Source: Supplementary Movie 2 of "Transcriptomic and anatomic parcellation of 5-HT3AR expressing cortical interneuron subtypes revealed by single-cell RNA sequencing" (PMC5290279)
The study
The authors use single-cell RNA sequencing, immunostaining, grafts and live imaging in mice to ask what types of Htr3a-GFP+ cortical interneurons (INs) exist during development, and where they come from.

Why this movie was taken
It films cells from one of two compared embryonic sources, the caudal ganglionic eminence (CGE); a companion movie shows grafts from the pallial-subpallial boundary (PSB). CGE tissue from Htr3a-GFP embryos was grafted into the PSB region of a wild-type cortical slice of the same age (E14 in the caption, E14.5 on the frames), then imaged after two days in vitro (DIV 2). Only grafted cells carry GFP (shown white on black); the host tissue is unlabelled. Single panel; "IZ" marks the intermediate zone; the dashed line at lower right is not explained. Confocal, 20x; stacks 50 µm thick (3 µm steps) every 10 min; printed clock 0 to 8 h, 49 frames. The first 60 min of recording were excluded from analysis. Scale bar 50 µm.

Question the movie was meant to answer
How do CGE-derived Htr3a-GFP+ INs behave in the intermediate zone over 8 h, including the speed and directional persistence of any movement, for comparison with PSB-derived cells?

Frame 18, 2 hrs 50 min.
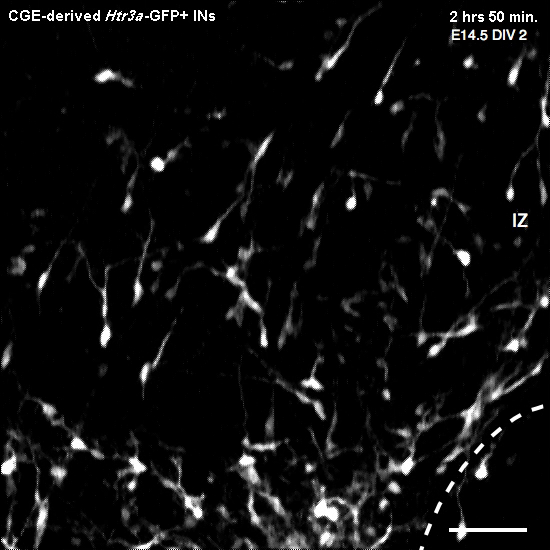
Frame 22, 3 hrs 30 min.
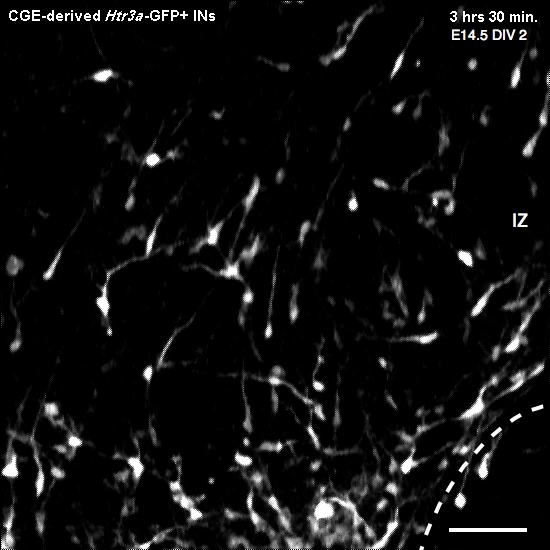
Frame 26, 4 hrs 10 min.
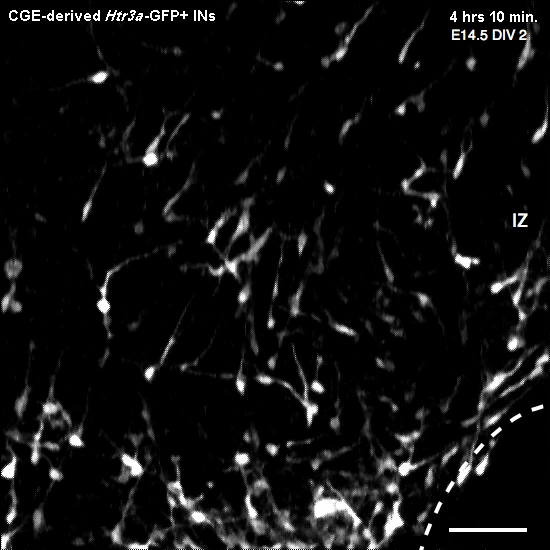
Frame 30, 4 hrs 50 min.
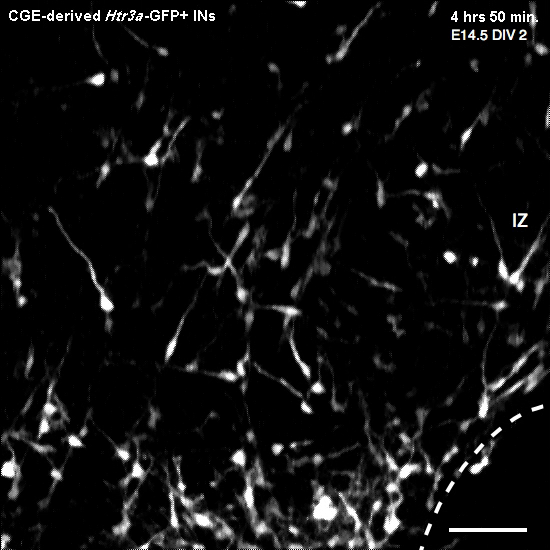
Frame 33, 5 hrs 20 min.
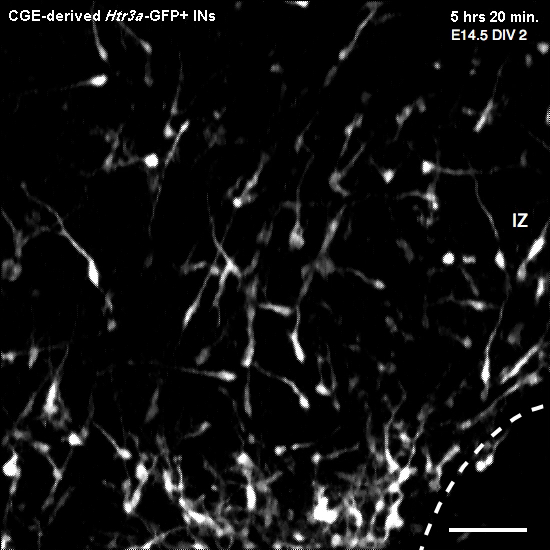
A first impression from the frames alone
The leading process reaches a crowded neuronal node, is lost, and the cell re-polarises away: possible contact repulsion between interneurons. Seen: from about 3 h 10 min the kept arm of this neuron curves toward the central star-shaped group, and from about 3 h 30 min to 4 h 10 min it appears to touch it, roughly 90 µm from the soma. The arm then fades (4 h 20 min), a second arm is present by 4 h 30 min, and by 4 h 40 min only the new arm remains, pointing away from the node; the soma follows it from about 5 h 10 min. The notes describe the process swap but do not link it to contact. Known: contact repulsion disperses Cajal-Retzius cells. Inference: a similar rule between CGE interneurons could produce some reversals and help them spread. Against a universal rule, other cells here cross neighbours without turning, so the effect would depend on context (tip-to-soma contact, or repeated contact). Projection could also fake the contact.

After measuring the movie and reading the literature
One neuron swaps arms near a cell cluster
A migrating mouse interneuron withdrew a long arm about 40 minutes after it appeared to reach a group of neighbours and left along a branch from the same fork; the movie cannot show that touch caused this, and ordinary swapping of branches explains it at least as well.

Migrating interneurons steer by putting out several branches, keeping one and withdrawing others. The question is whether one CGE neuron gave up its arm because it ran into a cluster of other interneurons. The movie lacks the tests this needs: depth of tip and cluster, visible host cells, and a blind comparison of contacting and free tips. What follows is one event and a few hand-picked comparisons.

The event is real. The far part of the old arm overlaps the upper cluster cell in frames 21-25, with a small gap in frame 22, and is mostly gone in frame 26. The arm shortens from its far end, 54, 44, 26 and 8 µm in frames 25-28. The replacement is 23 µm long in frame 27 and 60 µm in frame 29, nearly at right angles; the soma follows from frame 32. Frame-wide artefacts do not explain it.

The replacement is a re-grown branch. One on nearly the same line was present in frames 17-19, before the overlap, and absent in frames 20-26. The neuron was therefore already changing arms. In the companion movie one isolated neuron dropped one of two arms with no labelled cell beside it.

In four chosen overlaps the soma turned away in one, this event. In the others the arm grew on past a moving soma, the soma travelled along the line of a neighbour, and a second neuron moved into the very same cluster, from 84 to 6 µm of its centre.

Some results go the other way. The second neuron's far process also faded in frames 25-26, just when the old arm was lost, before signal rose about 9 µm to one side. The replacement arm's tip later shrank beside a neighbour as well. Arm loss thus followed up to three of four overlaps, though without a contact-free rate this means little: published controls make more than one new branch an hour. Joint fading may mean a signal at the cluster or a small depth change. Chance overlap is common: a random segment of this length meets a soma-like blob about one time in three.

The paper does not discuss branches or contact in the passages read, but its Fig. 4f uses this very neuron as its CGE example, with the bent arm at 4 h and the replacement at 5 h, and the cluster cropped out. Paired branches of which one is eliminated are already described for MGE interneurons.

Verdict: the arm swap is seen; its cause is untested. Ordinary branch selection is most likely (about 60%); repulsion by a labelled neighbour, about 15%.

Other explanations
1. Contact repulsion by a labelled cluster cell: about 15%. For: loss from the far end about 40 min after apparent contact; a second neuron loses its far process to the same cluster in the same interval. Against: soma moved toward the fork when overlap began; the second neuron re-approached and entered the cluster; 1 of 4 turned away.
2. Repulsion or a cue from unlabelled host cells: about 10%. For: host invisible; oligodendrocyte precursors are reported to repel cortical interneurons by contact. Against: untestable here.
3. Projection, misassigned tip or a local depth shift as the whole account: about 15%. For: simultaneous dimming of two processes at f25-f26; f22 gap; a random straight 68 µm segment meets a soma-like blob 33-38% of the time, and within its last 10 µm 11-12%. Against: loss is progressive over four frames, and the soma truly leaves along the other arm.
4. Whole-field drift, splicing, bleaching: rejected.

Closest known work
Nearest: PMC11412908 (opened): in control MGE interneurons the leading growth cone splits into paired branches, one collapses and its branch is eliminated; short polarity reversals are frequent. Same: branch loss with another taking over. Differs: MGE cells; no contact question.
PMC7642122 (opened): MGE interneurons make 1.83 tip splits/h and 1.18 side branches/h in controls, so arm loss within an hour of any overlap is expected often.
PMC4396449 (opened): review; on a chemical repellent one branch retracts while another is stabilised and sets direction.
PMC10538647 (opened): review; oligodendrocyte precursors repel cortical interneurons by contact (Lepiemme 2022, original not opened). Differs: glial repeller.
PMC4263148 (opened): CGE interneuron growth-cone dynamics under 5-HT3A; no contact repulsion in passages read.
Cajal-Retzius contact repulsion: original not returned by searches 17, 24, 29; from memory only.
Left as new: nothing shown; only the untested link between contact and turning in CGE interneurons.

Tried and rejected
My first version said the second neuron kept its process at the cluster; a check shows the far part faded in f26-f30 on the fixed line, so that claim is withdrawn. It also said the replacement arm was kept through f32-f39; its tip shortened, so only the soma path is now used.
Least-cost traces with detours (old arm in f16, f20, f26-f31, paths 96 µm or more) were used, if at all, only for first-gap positions backed by the kymograph; old-arm gaps for f29-f31 were discarded. The same tracer found a gap on the second neuron's path in every frame f16-f29, which speaks against an unbroken contact; a check gives 91% coverage of its far part at best (f24). The first left-arm kymograph used a poorly placed line. In a check the f17 old-arm value (63) is another cell on the line, and one offset line beside the near left branch lies on the main arm.
Not done: blind count of contacts, contact-free loss rate, depth test.

